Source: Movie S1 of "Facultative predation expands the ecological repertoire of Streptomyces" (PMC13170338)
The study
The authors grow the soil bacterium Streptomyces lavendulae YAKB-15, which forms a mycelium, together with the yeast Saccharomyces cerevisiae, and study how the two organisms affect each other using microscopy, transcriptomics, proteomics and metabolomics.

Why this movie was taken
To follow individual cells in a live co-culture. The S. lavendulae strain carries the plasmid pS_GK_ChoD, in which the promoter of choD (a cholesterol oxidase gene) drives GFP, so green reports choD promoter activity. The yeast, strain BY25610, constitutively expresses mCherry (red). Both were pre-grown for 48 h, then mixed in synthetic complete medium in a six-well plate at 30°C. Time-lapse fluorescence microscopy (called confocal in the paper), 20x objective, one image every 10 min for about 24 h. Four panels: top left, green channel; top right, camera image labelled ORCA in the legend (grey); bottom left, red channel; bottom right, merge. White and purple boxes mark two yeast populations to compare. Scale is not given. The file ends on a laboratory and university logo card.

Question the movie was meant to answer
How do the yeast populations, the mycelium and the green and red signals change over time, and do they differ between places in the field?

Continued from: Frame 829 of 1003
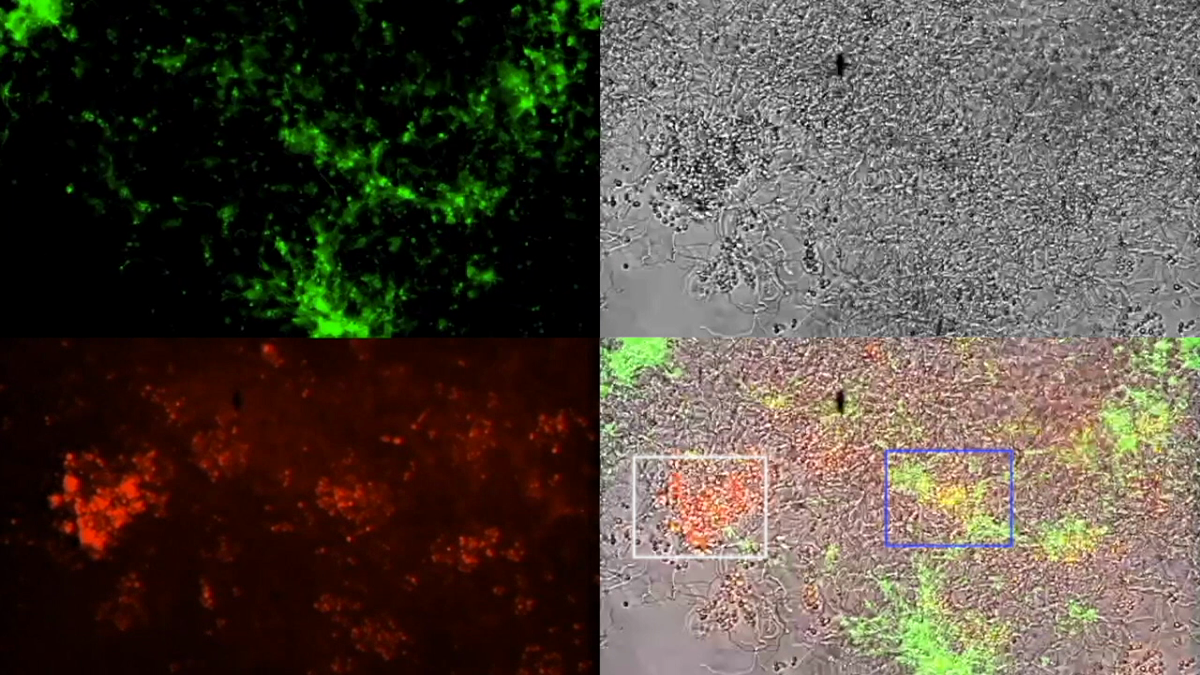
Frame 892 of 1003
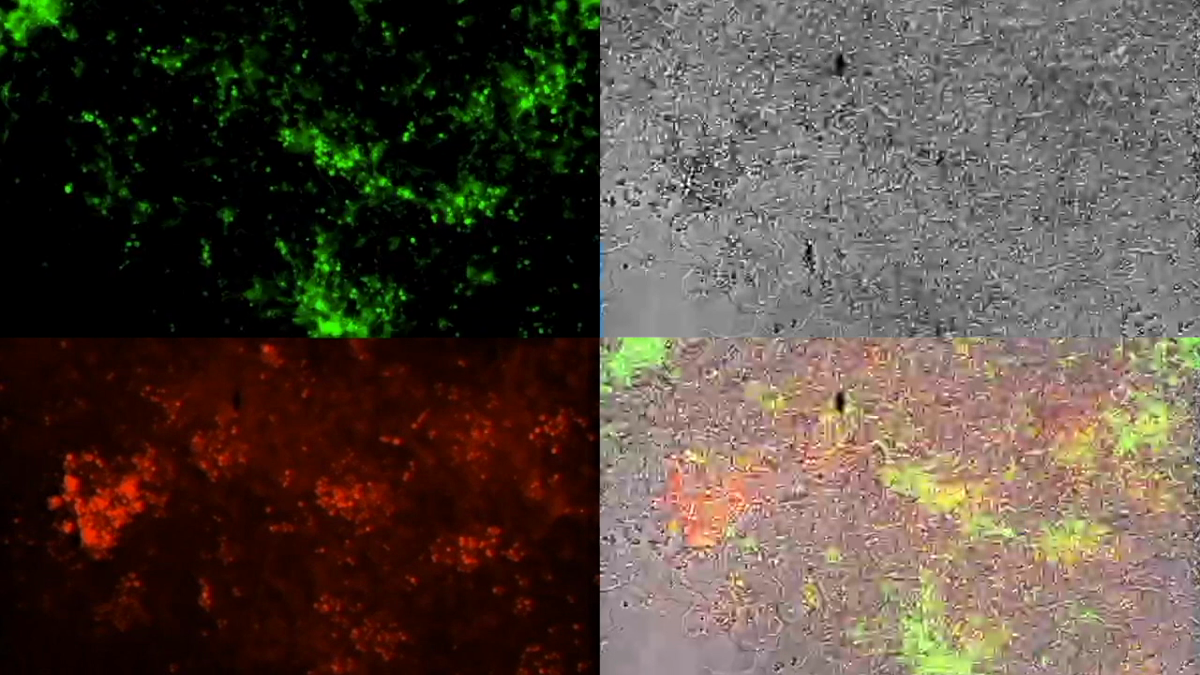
The bacterium's choD reporter signal recedes along its hyphae while yeast throughout the mycelium brighten in both fluorescence channels. GFP fades by about a quarter from the fine filaments of the lower-edge patch, and the strand joining it to the mesh above breaks up, though the dense cores stay bright. GFP is usually stable, so lower promoter activity alone might not dim it this quickly. Hyphal leakage or lysis, protein turnover, bleaching or focus could contribute.

Round, yeast-sized spots in the GFP channel now coincide with spots in the mCherry channel: outside the white-boxed cluster about three quarters of the fluorescent yeast-like bodies show both, within it only about a quarter. Purple-boxed yeast and the cluster beside them keep gaining mCherry-channel signal, whereas the white-boxed yeast fade slightly further. Neither mCherry spilling into the GFP channel nor choD activity explains signal on yeast in both channels. *S. cerevisiae* gains GFP-range autofluorescence under cytotoxic stress [PMC6092379], so the late brightening is probably a mark of damage rather than regrowth, but absorbed bacterial pigment is also possible and no death stain is present.

The final transmitted-light view is degraded by compression and cannot show lysis or hyphal growth.

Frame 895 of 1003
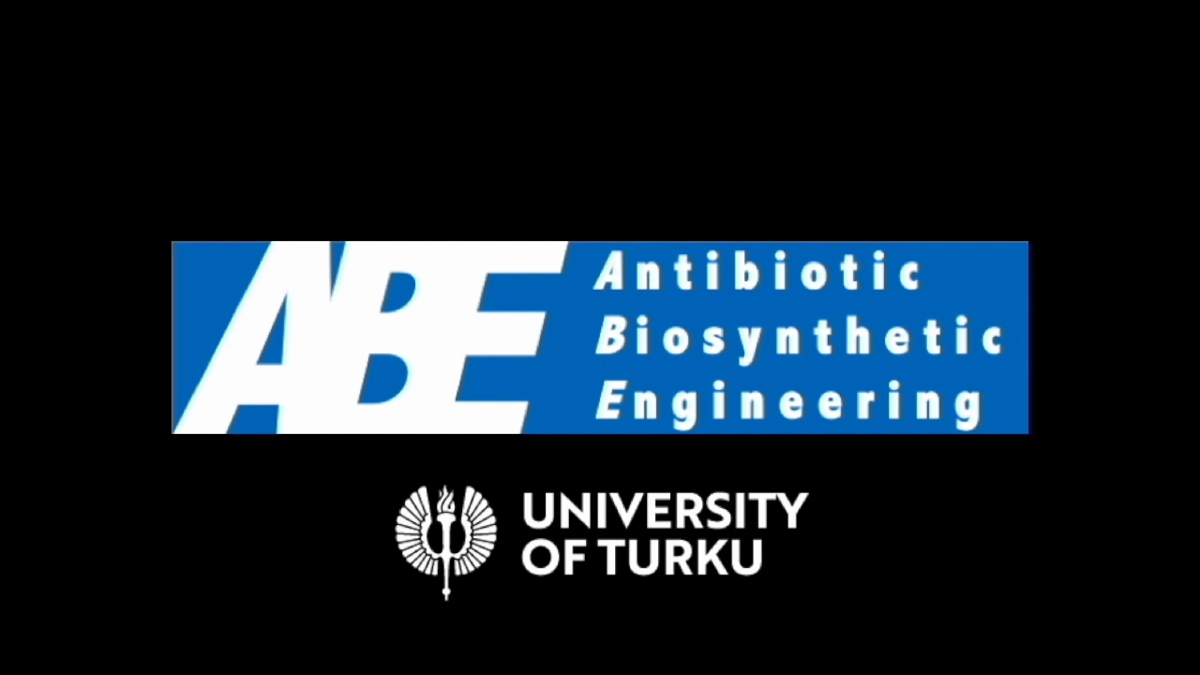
The recording of the co-culture ends here and a logo card replaces it, so the loss of all signal says nothing about either organism. The last view left both partners in place: *Streptomyces* mycelium across most of the field with choD reporter signal patchy and receding, the white-boxed yeast still the brightest in mCherry, and most yeast among the hyphae fluorescing in both channels.

Over the whole movie, yeast budded first, choD promoter activity then rose locally, and mCherry fell earlier in the purple-boxed yeast among GFP-positive hyphae than in the large white-boxed cluster. Later the dimmed yeast brightened again in both channels, probably through autofluorescence or a fluorescent bacterial product rather than recovery. That order fits bacterial harm to yeast, probably delayed by crowding, but fading far from GFP leaves starvation or other diffusible products possible. Yeast-alone and choD-deletion co-cultures, with a viability stain, would help separate these causes; this movie cannot show whether the dim yeast were dead.

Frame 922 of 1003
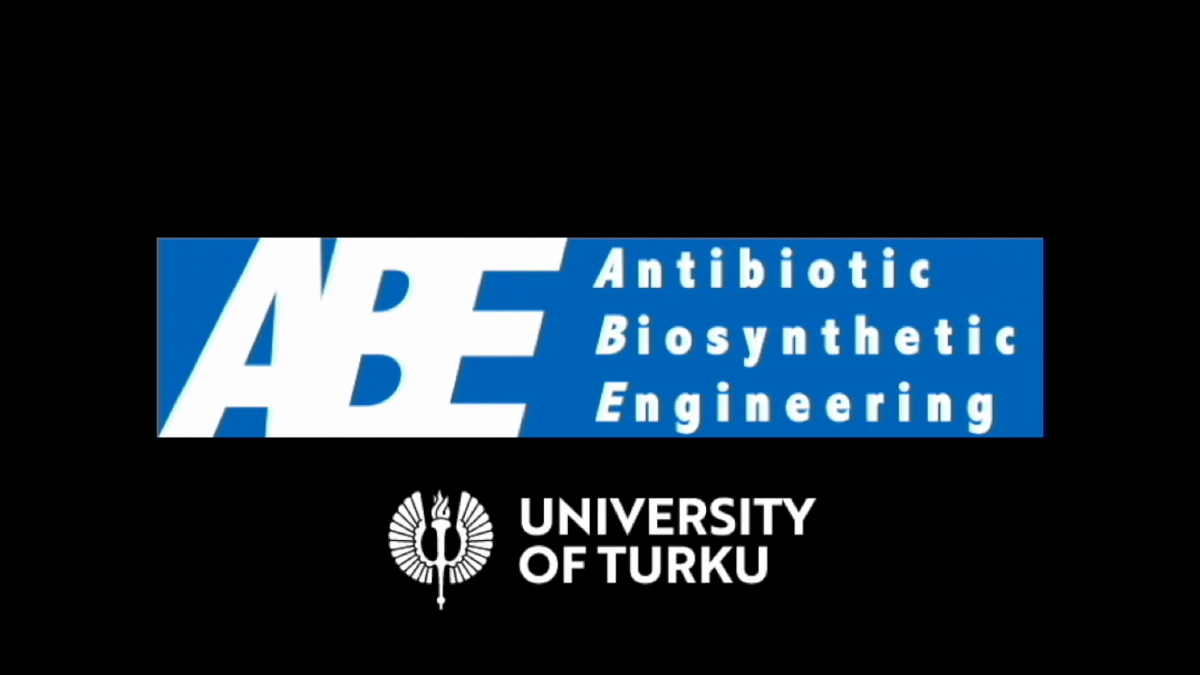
Neither *Streptomyces* nor the yeast can be followed over this interval, because only the closing logo card is on screen and its slow enlargement is a title effect. The biological record therefore stops at the last co-culture view, with the mycelium still covering most of the field, choD reporter signal patchy, mCherry brightest in the white-boxed yeast, and yeast among the hyphae fluorescing in both channels.

Nothing here changes the earlier reading: whether the remaining fluorescent yeast would have survived, or the mycelium would have kept choD active, lies beyond what this movie shows.

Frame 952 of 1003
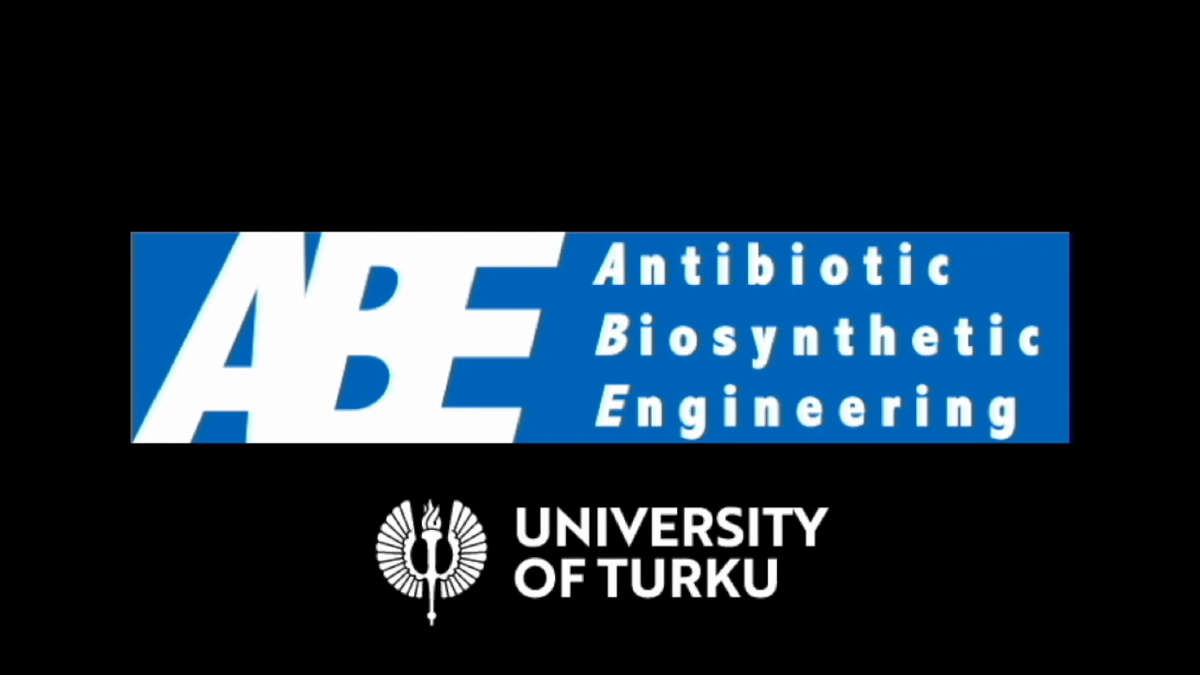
The co-culture is not on screen at any point in this interval, which shows only the closing logo card, so neither *Streptomyces* nor the yeast gives any new evidence. The conclusions from the last co-culture view stand: choD promoter activity rose in patches of the mycelium, and yeast among those hyphae lost mCherry earlier than yeast in the large white-boxed cluster. Whether bacterial products, nutrient shortage or both caused that loss remains open.

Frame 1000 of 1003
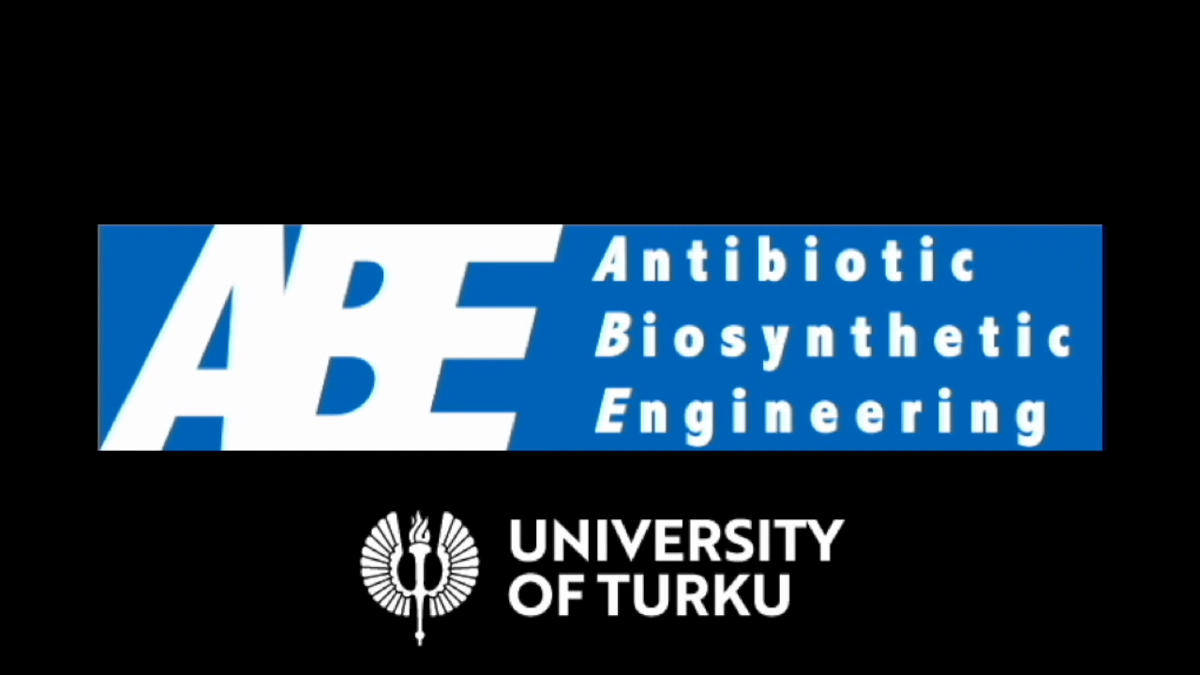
Neither *Streptomyces* nor the yeast appears in this interval, which shows only the closing logo card, so the movie ends without new evidence about either organism. The biological record still stops at the last co-culture view, where choD reporter signal was patchy in the mycelium, mCherry was brightest in the white-boxed yeast, and yeast among the hyphae glowed in both channels. The main reading is unchanged: yeast among the hyphae lost mCherry earlier than yeast in the large white-boxed cluster, but whether bacterial products, nutrient shortage or both were responsible, and whether the dim yeast were dead, cannot be settled from this movie.

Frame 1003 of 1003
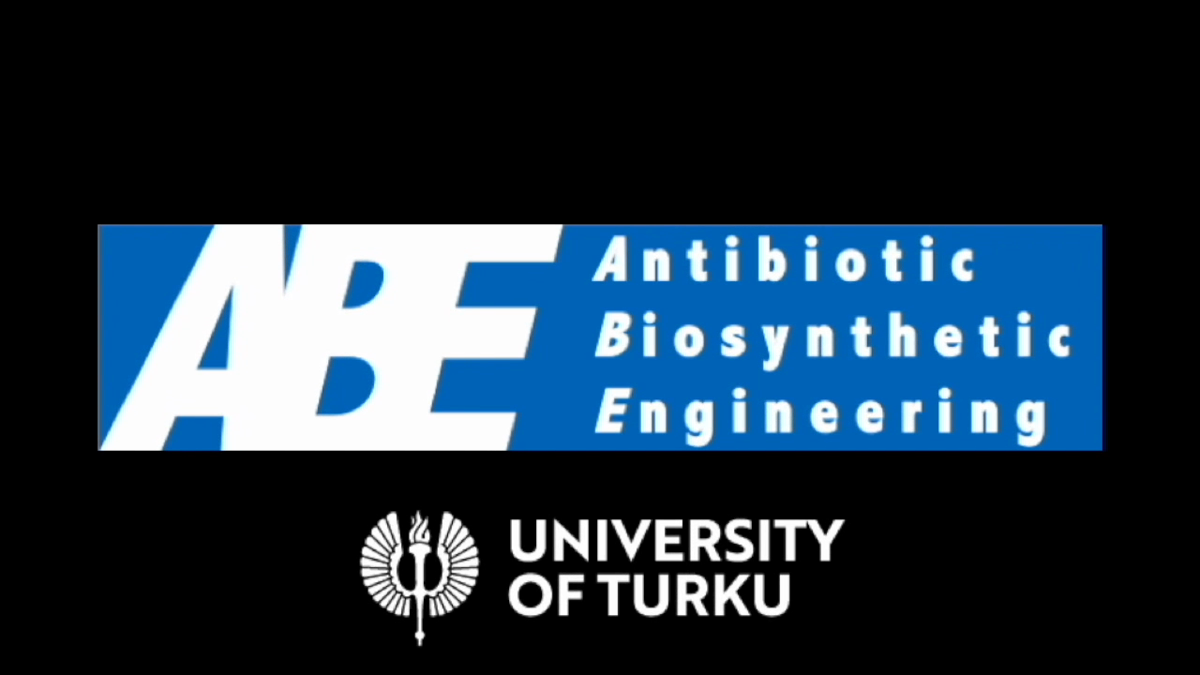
Neither *Streptomyces* nor the yeast is on screen in these last frames, which show only the unchanged closing logo card, so they add no evidence about either organism. The record still ends at the last co-culture view, with patchy choD reporter signal in the mycelium, the white-boxed yeast brightest in mCherry, and yeast among the hyphae glowing in both channels. The earlier reading stands: yeast among the hyphae lost mCherry sooner than those in the large white-boxed cluster, but the movie cannot tell whether bacterial products, nutrient shortage or both were the cause, or whether the dim yeast had died.

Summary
*Streptomyces lavendulae* spreads by extending and branching hyphae, while *Saccharomyces cerevisiae* buds into local clusters that become enclosed by the mycelium. Times follow from about one new image (10 min) per six frames.

Over the first 6-7 h (to frame 241), both organisms grow, yeast families merge, and the choD reporter stays almost silent despite contact. From about 8 h (frame 307), GFP rises in patches of mycelium. By about 11 h (frame 397), those patches spread and the purple-boxed yeast begin losing mCherry at their margin. By about 14 h (frame 505), these yeast are weak while the white-boxed core is still brightening; it peaks near 18 h (frame 641).

By about 19.5 h (frame 703), GFP marks a broad but patchy network, and the white-boxed population is the only large bright one. GFP peaks near 20-21 h (about frame 743), then recedes from fine hyphae. By about 23 h (frame 829) the white-boxed yeast have weakened, while dimmed yeast among the hyphae brighten in both the mCherry and GFP channels until the end. Yeast probably become stressed or die as bacterial products accumulate, nutrients run out, or both.

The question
The movie answers the descriptive question clearly. Yeast multiply and then lose mCherry, the mycelium fills most of the field, and choD promoter activity rises locally before partly receding. Places differ: purple-boxed yeast, flanked by GFP-positive hyphae, fade early, whereas the larger white-boxed cluster, bordered by open medium and little GFP, gains mCherry for hours longer (frames 397, 505, 641), weakening by frame 829. The authors' legend calls the white-boxed population unaffected; that fits most of the recording, but not the last several hours.

It answers only partly why they differ. Cluster size, hyphal contact and choD activity vary together, and yeast far from GFP also dim. Haze, focus and bleaching limit intensity comparisons. Neither cell death nor a role for ChoD is shown. Late GFP-channel signal cannot all be read as choD activity. Frames 895-1003 carry no biology.

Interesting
1. Large yeast clusters lose mCherry from rim to core (frames 505-703), and the cluster between the boxes then dims within about 1.5 h. Crowding may shelter inner cells from bacterial products, or cells may differ in physiological state. The pattern is fairly clear in the white-boxed cluster, but its cause is uncertain. Seeding clusters of different sizes, with a viability stain and yeast-alone controls, would test this.

2. The choD promoter turns on in dense patches hours after first contact, while the outermost new hyphae stay dark (frames 307-703). Earlier work found that this strain makes ChoD only with whole yeast cells, live or autoclaved [PMC6694107], yet contact here is not enough. Hyphal age, crowding or accumulated yeast products could set the timing. I am confident of the patchiness, less so of the age link, since GFP takes time to mature and accumulate. A constitutive second reporter, yeast-conditioned medium and bacteria-alone cultures would separate these.

3. Yeast that had dimmed among the hyphae brighten again in both channels (frames 703-892); by the end about three quarters of fluorescent bodies outside the white-boxed cluster show both, against a quarter within it. I am confident of the overlap, less so of its cause: autofluorescence of damaged yeast, as cytotoxic stress induces [PMC6092379], or an absorbed bacterial product. A GFP-free *Streptomyces* strain, unlabelled yeast, spectral imaging and a death stain would test this.

